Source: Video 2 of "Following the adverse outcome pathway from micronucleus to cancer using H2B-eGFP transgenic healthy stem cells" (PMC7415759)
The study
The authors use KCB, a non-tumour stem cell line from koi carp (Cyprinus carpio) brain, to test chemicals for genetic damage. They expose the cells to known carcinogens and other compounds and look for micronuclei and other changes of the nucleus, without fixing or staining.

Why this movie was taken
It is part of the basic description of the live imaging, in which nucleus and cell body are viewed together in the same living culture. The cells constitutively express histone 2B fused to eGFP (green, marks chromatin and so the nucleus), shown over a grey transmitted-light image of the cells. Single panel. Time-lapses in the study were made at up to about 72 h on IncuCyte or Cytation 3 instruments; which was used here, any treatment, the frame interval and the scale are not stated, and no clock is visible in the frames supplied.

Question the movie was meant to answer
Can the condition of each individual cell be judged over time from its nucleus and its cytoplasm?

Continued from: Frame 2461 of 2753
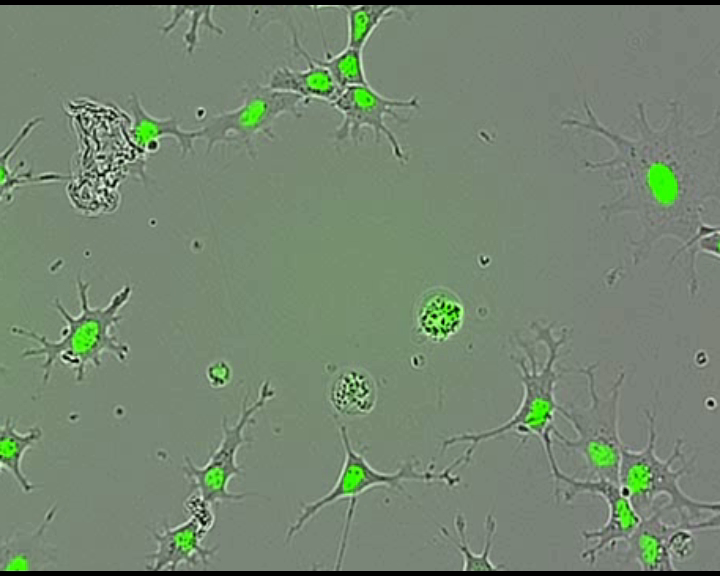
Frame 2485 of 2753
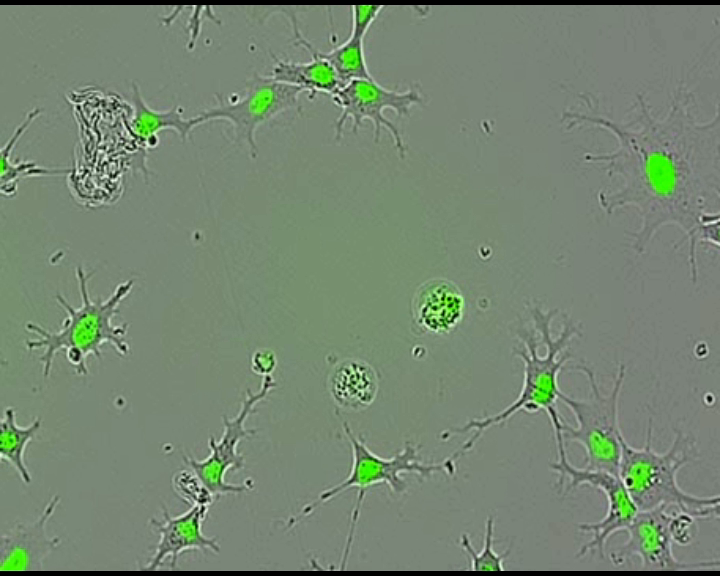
The adherent cells are mostly holding their contacts while thinning the processes between them, and no new division is visible. The star-shaped cell below the dead spheres drew its left arm down to a beaded thread, and the forked arm linking it to the many-armed cell also thinned and beaded, as cytoplasm leaving a process under tension would do. The many-armed cell keeps its finger-like fan; its H2B signal now has a darker crease, perhaps a fold or overlying material.

The small rounded cell moved gradually to the arm tip of the upper lower-left daughter and now touches it. Drift and sticking, or a pull by fine protrusions, could explain this; no engulfment is visible. That daughter's body narrowed and branched, while the remnant became rounder and swung out beside the waist, further favouring loose external attachment.

Both dead cells keep their pale membranes and granular H2B, with no recovery.

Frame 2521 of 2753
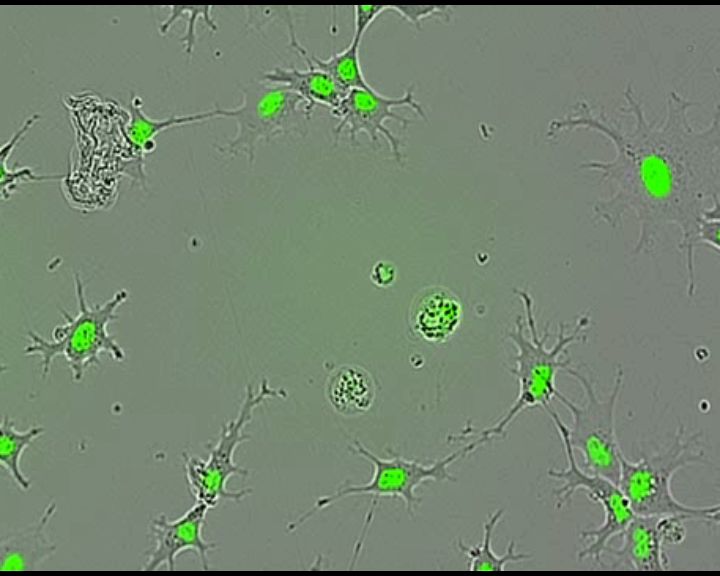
The adherent cells are strengthening some contacts and dropping others, with no new division or clear micronucleus. The star-shaped cell below the dead spheres reversed its withdrawal. Its nucleus moved toward the many-armed cell, its upper arm pulled in, and the bulbous tip smoothed into a slender link, as cytoskeletal pull along a regained contact would produce. The many-armed cell's fan thinned into separate spikes, while its H2B crease persists without a second nucleus appearing.

The small rounded cell left the daughter's arm tip and drifted to beside the brighter dead sphere, so that touch was neither firm adhesion nor the start of engulfment. In contrast, the lower-left remnant collapsed against the upper daughter and now appears as granules along its flank. This reopens uptake as a possibility, although a ruptured remnant stuck to the surface would look alike.

Beside the tangle, the daughter's link drew into a taut cord as the cell hanging from the upper cluster moved toward that cluster and spread a thin margin.

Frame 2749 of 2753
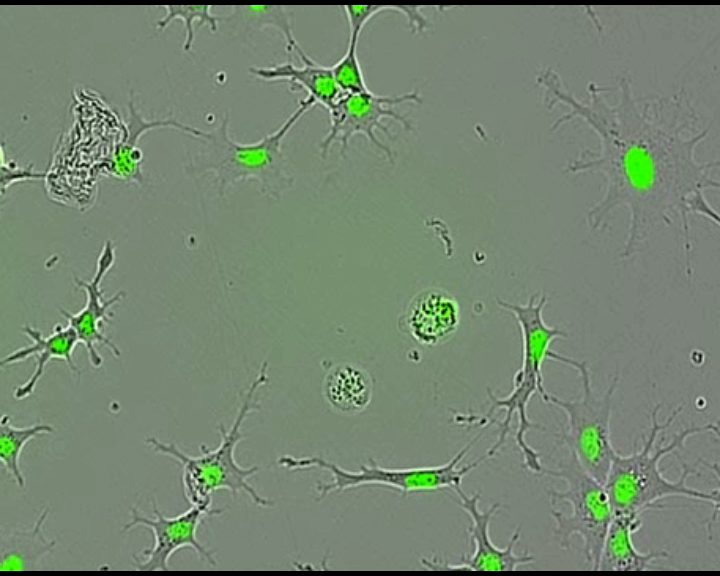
The isolated star-shaped cell below the tangle has divided. It drew in its arms and partly rounded up on a few thin spikes while its H2B condensed into a bar, a metaphase plate seen edge-on. The bar split across its short axis into two sets, a furrow closed between them, and both daughters are now regrowing tapered processes around a narrow junction. This is mitotic rounding on retraction fibres, cytokinesis and renewed adhesion. Neither daughter shows a clear micronucleus or chromatin bridge.

The many-armed cell's H2B crease faded as a dark body shifted onto its arm, so it was probably overlying material. The star-shaped cell below the dead spheres gained a contact from the cell beneath it. Its nucleus became triangular, then long and flat as its body stretched, probably under redirected tension.

The small rounded cell drifted out of view, confirming weak adhesion. The lower-left remnant repeatedly swung out and back against the daughter, weakening uptake again. Neither dead sphere recovers; H2B in the newer one fades further and is now strongest on one side, as chromatin breaks down or leaks.

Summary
Koi brain stem cells stay spread by balancing protrusion and adhesion against contractile tension, while H2B-eGFP reports the chromatin inside them. Throughout the movie, living cells extended, thinned and exchanged contacts, and their nuclei moved and changed shape along the stretched bodies.

Six cells divided: the broad cell's partner (chromatin splitting near frame 741), a cell beside the upper cluster (1251), the cell under the tangle (1501), and cells at lower right (1806), lower left (2191) and below the tangle (2641). In each, H2B contracted and then parted into two sets in re-spreading daughters; four showed a plate edge-on.

Two cells died. The central cell condensed its chromatin, began to split (326–371), then merged into one sphere that swelled, so failed division is likely. The broad cell collapsed and blebbed from interphase (1916–1951), and its membrane lifted by 2461. H2B faded in both. I saw no clear micronucleus. Real time and treatment are unknown.

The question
For most cells, yes, if they are followed closely. Nucleus and cytoplasm together separated interphase, mitosis with anaphase and furrowing (731–751, 1781–1811, 2176–2201, 2626–2651), blebbing death, and late death with lost rim and fading H2B (551–741, 2391–2461). Neither view sufficed alone: patchy H2B in a round cell meant mitosis, death or poor attachment, and only the sequel decided. The rounded cell in the upper cluster looked dying from frame 1, yet flattened into the cluster by 1806.

Timing matters too. Plates lasted only about 10–20 frames and chromatin split within about 10, so sparse viewing misses them. The drifting rounded cell stayed undecided, overlying material mottled nuclei, daughters overlapped at 1429, and cells left the field. Small micronuclei could have been missed.

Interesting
1. The two deaths began differently: one after what looks like a failed division, the other from interphase in a cell with vesicles beside its nucleus since frame 1. Both then bled into lobes, rounded and swelled, as in secondary necrosis after apoptosis (PMC5216131). I am sure of the deaths, fairly sure of the failed division, unsure of any role for vesicles. Tubulin or spindle markers, LysoTracker, annexin V, propidium iodide and caspase inhibitors would test this.

2. Several divisions kept long processes attached (741, 1501, 1806, 2191), whereas the upper-cluster cell rounded fully (1241). Single mammalian cells on flat dishes typically round up completely (PMC4872764), so this is unusual. Retained processes might preserve contacts and guide the daughters. The difference is clear; its function is not. Confocal imaging of tubulin and F-actin would show it.

3. Nuclei lengthened, flattened or became triangular as contacts changed (1099, 1807, 2749), suggesting cytoskeletal force reaches the nucleus. The association is clear; the cause is not. Cutting single processes by laser, blebbistatin, or disrupting the LINC complex would test it, and show whether tension alone alters the nuclear shapes scored as damage.

